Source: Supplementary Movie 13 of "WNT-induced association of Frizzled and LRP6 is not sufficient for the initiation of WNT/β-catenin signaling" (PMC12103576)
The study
The authors examine how WNT ligands affect the cell-surface receptor Frizzled 5 (FZD5) and its co-receptor LRP6, using energy-transfer assays, signaling readouts and single-molecule tracking in living cells.

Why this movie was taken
It is the untreated (no added WNT) condition for LRP6-5A, a mutant LRP6 lacking the phosphorylation sites in its C-terminal tail. Living CHO-K1 cells transiently express SNAP-FZD5 (SiR-647 label, magenta) and Halo-LRP6-5A (R110 label, green) at low density, so that single molecules can be seen as spots. Overlapping magenta and green appear white. Single panel, TIRF microscopy, which shows the membrane next to the coverslip, at 37 °C. Images were acquired every 33 ms, 400 per sequence; this file has 100 frames and is said to play in real time, but how its frames map to the acquired ones is not stated. No clock is printed. Scale bar 10 µm.

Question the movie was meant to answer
Without added WNT, how do individual FZD5 and LRP6-5A molecules move in the membrane, and how often and for how long do they coincide?

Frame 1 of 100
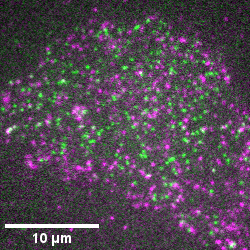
FZD5, a seven-pass receptor, and LRP6, a single-pass co-receptor, share the basal membrane of this CHO cell. In the established pathway, WNT engages both. Dishevelled acts at FZD, and kinases including GSK3 and CK1 phosphorylate LRP6's tail, which then holds Axin and inhibits the complex that destroys β-catenin. LRP6-5A keeps the extracellular and membrane-spanning parts but lacks those tail phosphorylation sites, so it should be unable to dock Axin in this way. Filming it without added WNT asks how often the two receptors meet on their own, and whether any pairing persists without that phosphorylated tail. CHO cells may still have some WNT and receptors of their own.

At this moment most receptors appear unpaired: FZD5 and LRP6-5A form separate, diffraction-limited spots scattered across the cell's footprint, each probably one or a few molecules. A minority coincide, including spots near the cell margin. Since such a spot spans a few hundred nanometres, far more than a receptor, one frame cannot separate binding from chance proximity. FZD5 also gathers in a patch over 1 µm wide with some LRP6-5A signal, possibly an endocytic or membrane-fold site. Whether pairs travel together must come from later frames.

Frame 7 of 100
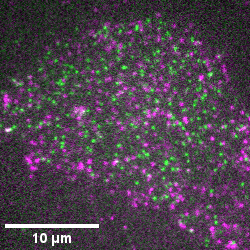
FZD5 and LRP6-5A are mostly wandering independently in the fluid membrane, with a slower or confined subset. Many spots of both receptors change position between neighbouring frames, as expected for Brownian diffusion of membrane proteins. Others hold nearly still, probably in clathrin-coated pits or against cortical actin fences. The wide FZD5 patch also stays in place, which fits a fixed membrane structure better than a chance crowd of receptors.

Coincidences come in short and longer forms. In the lower part of the cell, one overlap loses its FZD5 signal by the next frame while LRP6-5A remains, suggesting a passing encounter, though blinking could look the same. Nearby, another overlap lasts about three frames, and one persists throughout with little displacement, as does the bright pair at the cell margin. Without added WNT, such stationary overlap could mean binding or shared trapping in one structure. Only joint movement would favour a true complex, and I see no clear case yet.

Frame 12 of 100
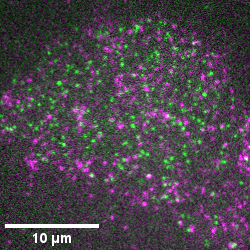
FZD5 and LRP6-5A keep exchanging partners and positions by diffusion, and the overlaps that last are still ones that barely move. Toward the lower part of the cell, a nearly immobile FZD5 spot has weak LRP6-5A signal at first, loses most of it for about two frames, then shows strong overlap for the last three. That fits repeated visits to a site where FZD5 is held, perhaps a coated pit or cytoskeletal corral, although fluctuating LRP6-5A signal could look the same. A nearby overlap lasts about two frames before only FZD5 is evident.

The bright pair at the cell margin is really an elongated group about 1 µm long. It stays in place, but FZD5 drops to about half its earlier signal at frames 11–12 while LRP6-5A keeps most of its own. FZD5 may have bleached, separated or moved out of the evanescent field; LRP6-5A staying behind makes joint internalisation unlikely. The wide FZD5 patch remains anchored but changes outline, as expected if receptors rearrange within or around it. I still see no clear joint travel.

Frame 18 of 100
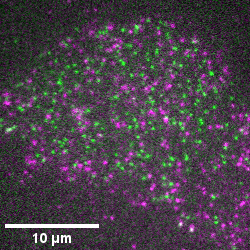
FZD5 and LRP6-5A still diffuse mostly as separate molecules, but several FZD5 sites that hardly move now hold LRP6-5A signal for many frames. In the mid-cell, one bright overlap lasts throughout, jittering by less than about half a micrometre. At the right edge, a nearly stationary FZD5 spot that carried LRP6-5A in the opening frames regains it by frame 13, after a fade of about two frames, and still has it. Below it, another FZD5 spot shows clear LRP6-5A overlap at frames 15–17, and by frame 18 the two are slightly offset. Two older overlaps weaken by frames 17–18, one of them leaving mainly FZD5.

Long coincidence therefore occurs without the phosphorylated tail or added WNT. Contacts through LRP6's remaining domains could contribute, but shared holding in coated pits or cytoskeletal corrals is at least as likely: in other cells, FZD and LRP6 are continuously taken up through clathrin [PMC12095580]. The overlaps jitter in place rather than travel, so a freely diffusing complex remains undemonstrated.

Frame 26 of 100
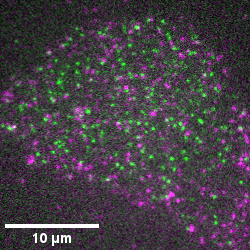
LRP6-5A can be held in place without visible FZD5. In the mid-to-lower cell, several LRP6-5A spots barely move across this whole interval with no lasting FZD5 signal on them. The mutant's immobility therefore doesn't seem to depend on pairing, and coated pits or cortical actin corrals probably hold it, though unlabelled endogenous receptors could contribute. This strengthens shared trapping as an explanation for long overlaps.

Those overlaps also end, and usually one receptor goes first. In the bright mid-cell one, LRP6-5A weakens at about frame 20 and FZD5 only at about frame 24; both are faint by frames 25–26, close to where they were. That staggered loss fits bleaching or separate escape better than joint internalisation. The offset pair near the right side loses its FZD5 by frame 21 and keeps LRP6-5A, while the overlap above it persists to frame 26. At the cell margin, the group that had lost most FZD5 regains some around frames 22–26, beside LRP6-5A that never left. Lower down, FZD5 collects from about frame 22 beside a stationary LRP6-5A spot, adjoining more than coinciding. Joint travel is still not evident.

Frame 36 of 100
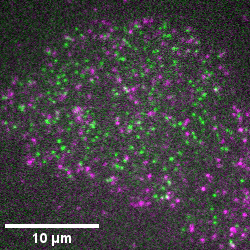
FZD5 that is held in place keeps gaining and losing LRP6-5A, so the overlap is reversible at sites that themselves persist. In the upper mid-cell, a nearly stationary FZD5 spot has LRP6-5A about a third of a micrometre away at frame 26, overlaps it strongly at frame 28, weakens around frame 31 and overlaps again at frames 33–36. One LRP6-5A molecule exploring the same small area or several visiting in turn would both fit. Between frames 33 and 35 the two shift the same way by about 0.2 µm, too little to separate joint movement from jitter within one corral.

Near the right edge, the overlap that lasted to frame 26 becomes mainly FZD5 by frame 28: LRP6-5A left or bleached, and joint internalisation does not explain this ending. A new stationary overlap forms nearer the cell's upper right by frame 33, and lower down the adjoining pair now coincides.

Being held close does not ensure merging: one LRP6-5A spot sits beside the anchored FZD5 patch until about frame 31, then fades without visibly joining it. Shared trapping with partner turnover still fits best; I see no joint travel of any length.

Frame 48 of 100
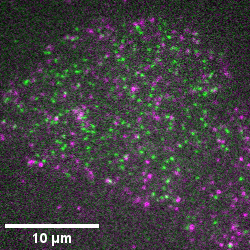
Anchored FZD5 sites continue to turn over their LRP6-5A, and one now shows this quickly. In the lower mid-cell, an FZD5 spot that hardly moves has LRP6-5A just beside it through frame 40, overlaps it strongly at frames 44–46, then loses about half of that signal at frames 47–48. Since FZD5 remains throughout, the site itself outlasts the LRP6-5A visit; brightness fluctuation in one label remains possible.

The upper mid-cell overlap comes apart from about frame 38. LRP6-5A stays near the old position through frame 48, while FZD5 fades there and brightens roughly half a micrometre or more away, so the partners separate without both being lost. At the lower margin, by contrast, a pair stays overlapped from frame 38 to 48 with little displacement, and the overlap near the cell's upper right also still holds, so dwell times vary widely. Next to the anchored FZD5 patch, compact LRP6-5A signal spreads into several spots, most staying outside it, so proximity still doesn't drive merging.

Temporary co-confinement, with or without weak binding, fits best. I see no convincing joint travel.

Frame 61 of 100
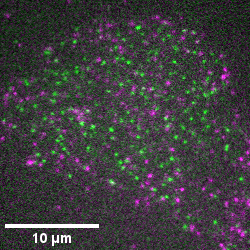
FZD5 can also be held in place without lasting LRP6-5A, the counterpart of the LRP6-5A-only sites seen earlier. At the lower-left margin, a bright FZD5 cluster stays put from frame 48 to 61 with LRP6-5A mostly beside it. A mid-cell FZD5 spot lasts to about frame 52, then spreads and dims, perhaps as receptors escape or bleach. Confinement of either receptor therefore doesn't seem to need visible pairing.

Where the two do meet, the overlap still fluctuates. A lower mid-cell site is mainly FZD5 at frame 52, has strong LRP6-5A beside FZD5 at frame 55, overlaps brightly at frame 59 and is weak in both by frame 61. The lower-margin pair persists, but shifts toward LRP6-5A at the end.

LRP6-5A signal also appears within the anchored FZD5 patch around frames 55–57, then lies mainly at its edge, so my earlier view that LRP6-5A mostly stays outside was too strong: entry seems possible but brief. I see no clear joint travel.

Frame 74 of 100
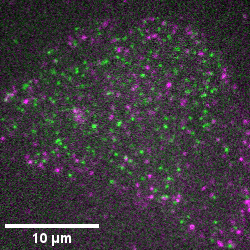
FZD5 and LRP6-5A keep meeting temporarily at sites that hold them, and an overlap can end through loss of either signal. The lower-margin pair loses most of its FZD5 signal at frames 63–68, regains some beside LRP6-5A at frames 69–72, and lacks it again at frame 74, with LRP6-5A almost where it was. FZD5 may be leaving and returning, being replaced, or blinking, but the LRP6-5A outlasting it argues against joint internalisation here.

In the upper mid-cell LRP6-5A is the anchored partner: it keeps one position throughout, FZD5 overlaps it most strongly around frames 63–65 and more weakly through about frame 72, then is nearly gone by frame 74. So either receptor can be the one held while the other visits. The lower mid-cell site remains active: weak overlap at frame 61 was not its end, since it brightens at frame 65 and again at frame 74. At the left margin, FZD5 gains clear LRP6-5A overlap by frames 72–74.

Nearby, an FZD5 spot without obvious LRP6-5A dims around frames 65–67 and is bright again in place by frame 70, through blinking or replacement at a retentive site. Shared confinement, perhaps with weak binding, still fits; joint travel isn't evident.

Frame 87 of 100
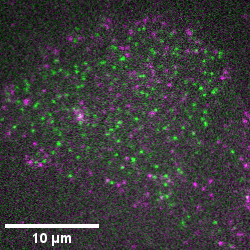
FZD5 and LRP6-5A can stay in the same small membrane neighbourhood without merging, which fits shared confinement better than a tight complex. In the lower mid-cell, the site that had brightened by frame 74 resolves into FZD5 with LRP6-5A about half a micrometre away, and both hold those positions from frame 81 to 87. Below it, a nearly stationary FZD5 spot has LRP6-5A close by from frame 76, first on one side, then beneath, then on the other. This is the FZD5 spot that LRP6-5A visited until about frame 20; it has since kept its place to within about 0.1 µm, mostly alone. One LRP6-5A exploring the same corral, or several passing in turn, would both fit.

Anchoring also works the other way round: right of mid-cell, a nearly fixed LRP6-5A spot gains FZD5 around frame 78, has little at 79, overlaps it strongly at 82–83 and loses the overlap by 85.

The FZD5 patch holds compact LRP6-5A signal within it from about frame 75 to 87, much longer than its brief entry at frames 55–57. I still see no clear joint travel.

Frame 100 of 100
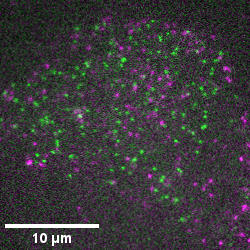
LRP6-5A stays within the anchored FZD5 patch to the end of the movie, completing about 25 frames, the longest co-residence I've seen there. The overlap is most compact at frame 93. FZD5 then weakens while LRP6-5A remains near the centre, through rearrangement, exit or bleaching. Another LRP6-5A spot hovers within about a micrometre below it, brightest around frames 95–98 and dimmer but still present at 100, so a receptor can linger beside the patch without entering.

LRP6-5A also gathers without FZD5: toward the left side of the cell it lines up in a short row from about frame 93, perhaps along a cytoskeletal boundary or membrane fold. In the lower mid-cell, the separated FZD5 and LRP6-5A neighbours occupy nearly the same places at frames 87 and 100, still unmerged.

Overall, without added WNT or the phosphorylated tail, the receptors meet for one to many frames, mostly at confining sites. Over the whole movie, about 2.6% of FZD5 spots lie within 0.11 µm of LRP6-5A, only about a third more than the 1.9% found when one set is displaced. Weak binding remains possible, but I saw no convincing joint travel.

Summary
FZD5 and LRP6-5A diffuse in the CHO cell's basal membrane and repeatedly stop at confining sites, where they overlap for a time and separate. In the established pathway, WNT brings the receptors together and LRP6's phosphorylated tail recruits Axin [PMC2654145]. Here no WNT is added, and the mutant lacks those phosphorylation sites.

Times are in frames; the whole file spans about 3.3 s if its frames are consecutive acquisitions. At frame 1 most spots were unpaired. By frames 13–18 several nearly still FZD5 sites held LRP6-5A, and most of those overlaps faded between frames 20 and 28, usually one receptor before the other. Other sites gained and lost overlap at frames 28–38, 44–48 and 55–74. A lower-margin pair lasted from about frame 38 to 62, then lost, regained and lost FZD5 by frame 74. A micrometre-wide FZD5 patch stayed anchored throughout, with compact LRP6-5A within it from about frame 75 to the end. Detected spots fell from 223 to about 130 for FZD5 and from 193 to 130 for LRP6-5A, probably mainly by bleaching, so some apparent separations may be dye loss.

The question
This movie answers partly. Both receptors show mobile and nearly immobile molecules: about a quarter of the longer tracks of each stay within roughly 0.1 µm, and the average track spreads at about 0.06–0.07 µm²/s if frames are 33 ms apart, an underestimate for fast molecules. Either receptor can be held without a visible partner.

About 2.6% of FZD5 spots lie within 0.11 µm of LRP6-5A, against 1.9% by displaced-position chance. The excess is no smaller when the two receptors are compared eight frames apart, so much of it comes from places both occupy. The same counting gives 2.8% against 1.8% for normal LRP6 without WNT (Movie 1), 3.1% against 2.5% for the unrelated β2-adrenergic receptor (Movie 11), and 11% against 2.4% for LRP6-5A soon after WNT-3A (Movie 15). These are single cells, but WNT-3A's effect is large, doesn't appear to need the phosphorylated tail, and is absent here. Overlaps last from one or a few frames to about 25, mostly at sites that barely move. The paper's own tracks (Movie 14) mark short shared stretches, mostly under a micrometre, so brief joint movement isn't excluded. Shared confinement, with weak binding still possible, fits better than a stable diffusing complex.

Receptor names follow this movie's legend; the track movie of the same cell draws the two labels the other way round, which leaves the pairing result unchanged. True dwell times need bleaching correction and more cells.

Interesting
1. FZD5 holds a micrometre-wide patch in place from frame 1 to 100 while its outline changes. It could be a clathrin plaque, an adhesion or a membrane fold. Its persistence is clear; its identity is unknown. Imaging clathrin, paxillin and a membrane dye together would separate these, and photobleaching the patch would test exchange.

2. LRP6-5A stops without visible FZD5, including one mid-to-lower spot at the same place in every frame with almost no FZD5 signal. Tail phosphorylation at the mutated sites is probably dispensable for this trapping. I am only moderately confident: unlabelled receptors could hold it, and some still spots may be labelled protein stuck to the glass, since one lies outside the cell. Wild-type LRP6 tracking, receptor knockout, clathrin inhibition and mild actin disruption would test it.

3. One FZD5 spot in the lower cell stays within about 0.1 µm for all 100 frames and has LRP6-5A on or beside it twice, up to about frame 20 and at frames 76–90. In the upper mid-cell the roles reverse, with FZD5 visiting a fixed LRP6-5A. Retentive sites may bring receptors near each other before WNT acts. This is tentative, because blinking mimics return. Brighter, photostable dyes and randomised-track controls would test it.

